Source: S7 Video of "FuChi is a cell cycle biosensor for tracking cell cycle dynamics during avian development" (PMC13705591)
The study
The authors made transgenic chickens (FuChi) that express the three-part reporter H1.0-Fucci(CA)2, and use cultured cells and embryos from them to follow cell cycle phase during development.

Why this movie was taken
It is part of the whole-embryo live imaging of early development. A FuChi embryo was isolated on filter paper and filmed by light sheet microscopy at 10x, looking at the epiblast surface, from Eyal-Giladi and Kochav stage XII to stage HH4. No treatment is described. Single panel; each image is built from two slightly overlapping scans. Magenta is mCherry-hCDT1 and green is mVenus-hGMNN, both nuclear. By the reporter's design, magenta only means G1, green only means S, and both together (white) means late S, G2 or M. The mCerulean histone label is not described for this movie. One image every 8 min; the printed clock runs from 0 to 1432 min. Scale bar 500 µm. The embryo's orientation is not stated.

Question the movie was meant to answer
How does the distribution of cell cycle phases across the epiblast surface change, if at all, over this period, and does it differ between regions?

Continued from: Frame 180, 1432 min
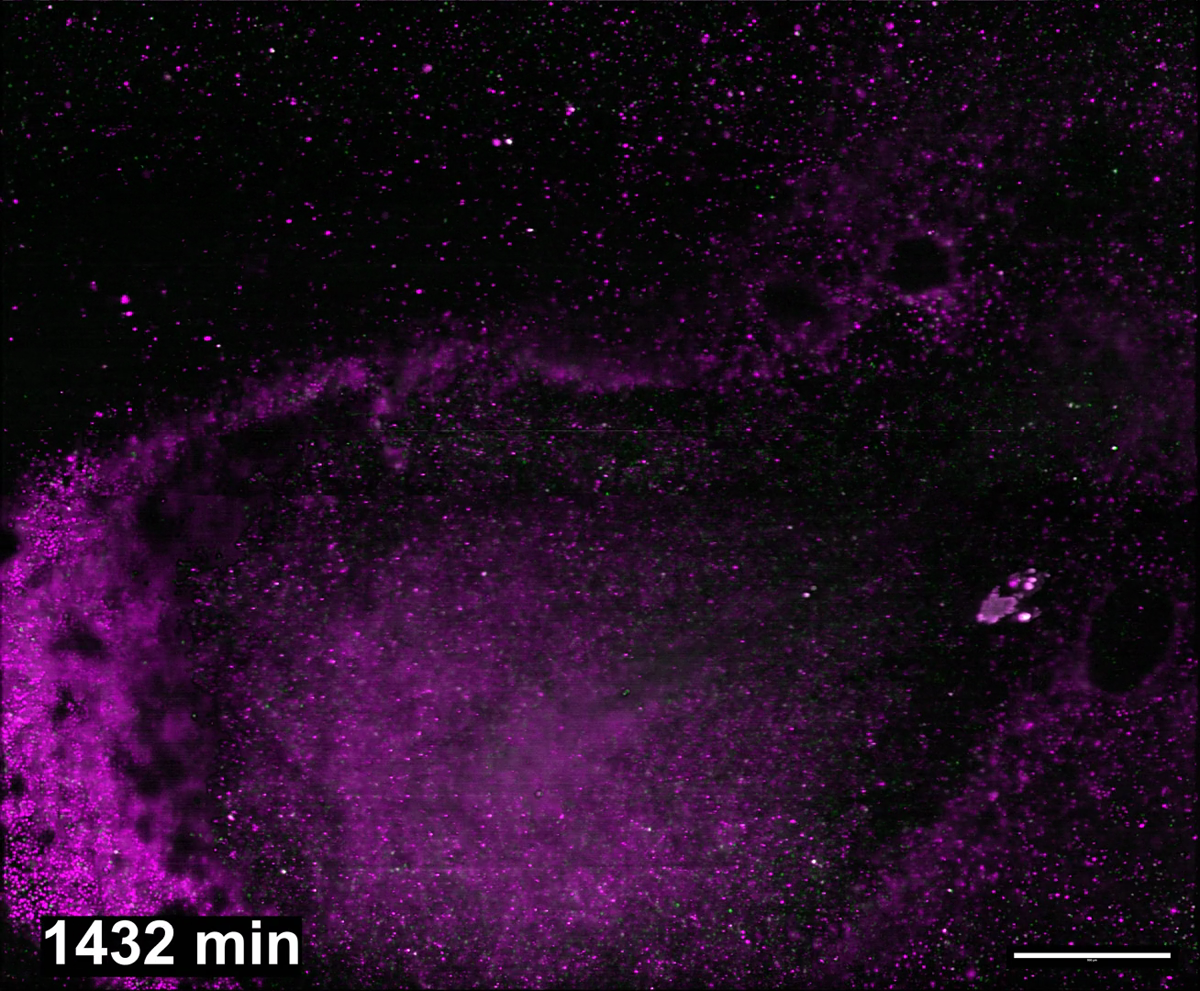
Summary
The epiblast renews itself by division while its cells flow to build the primitive streak. The reporter follows this through CUL4-Ddb1, which removes hCDT1 in S, and APC/C-Cdh1, which removes hGMNN in G1. At 0 min about 60% of nuclei were in late S, G2 or M. G1 cells rose to 37% by 200 min, levelled off, fell to 29% near 560 min as more cells reached S and G2, and rose again by 688 min, so many cells probably cycled as a loosely aligned cohort.

The sheet contracted until about 400 min and then expanded. From about 340 min two counter-rotating vortices formed around a midline stream that left one crowded flank and peaked near 2.7 µm/min around 560 min. From about 800 min a likely streak grew along that line, reaching the centre of the area pellucida by 1096 min, as the side tissue swept posteriorly and the midline stream stopped. At the opposite, anterior end an hCDT1-rich crescent, perhaps displaced hypoblast, brightened, moved outward and developed gaps by 1432 min. The streak then faded into haze, so HH4 could not be confirmed.

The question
Phase distribution changes, and it differs between regions. hCDT1-only nuclei go from 8% (0 min) to about 37% (200–400 min), 29% (560 min) and 39% (768 min), with the interior first and the outer epiblast later, while neighbouring cells always differ. The posterior flank joins the second G1 rise only weakly and then diverges: by 1096 min over half its nuclei are hGMNN-only, while lateral epiblast beside it reaches about half hCDT1-only. The crescent is mostly hCDT1-only from 1096 to 1432 min, but it is probably not epiblast. Another embryo in this study shows the same two rises in a small embryonic region (S9 Video), so the pattern is not peculiar to this one, yet development cannot be separated from storage, isolation or warming. Central haze and late hGMNN dimming prevent reading the final frames as tissue-wide G1 arrest. The percentages are automated estimates of resolvable nuclei.

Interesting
1. The epiblast shows two G1 rises 8–9 h apart, starting from a late-cycle excess. Chilled blastoderms are known to arrest near G2/M (PMC9033001), so release from storage may have partly aligned the cells. Several marked cells in S9 Video divide twice about 8–9 h apart, which fits. I am confident of the rises, less of the cause. Embryos from unstored and stored eggs, filmed alike, would test it.

2. The crescent cells move forward while staying mostly hCDT1-only. Displaced hypoblast may migrate in G1 or quiescence, but the hypoblast-side movie (S11 Video) shows no such crescent at HH3. I am fairly confident of the phase, not of the identity. Hypoblast markers in optical sections, with EdU and the histone label, would test both. Forcing S entry would test whether arrest aids movement.

3. The posterior flank, where cells converge and the streak forms, keeps most cells in S while lateral tissue gains G1 cells. Fast cycling may keep this tissue fluid enough to rearrange; blocking proliferation is known to disturb the vortices and the streak (PMC7511600). Depth and dimming limit my confidence to moderate. Tracking nuclei into and out of the flank, then blocking S there locally, would test it.

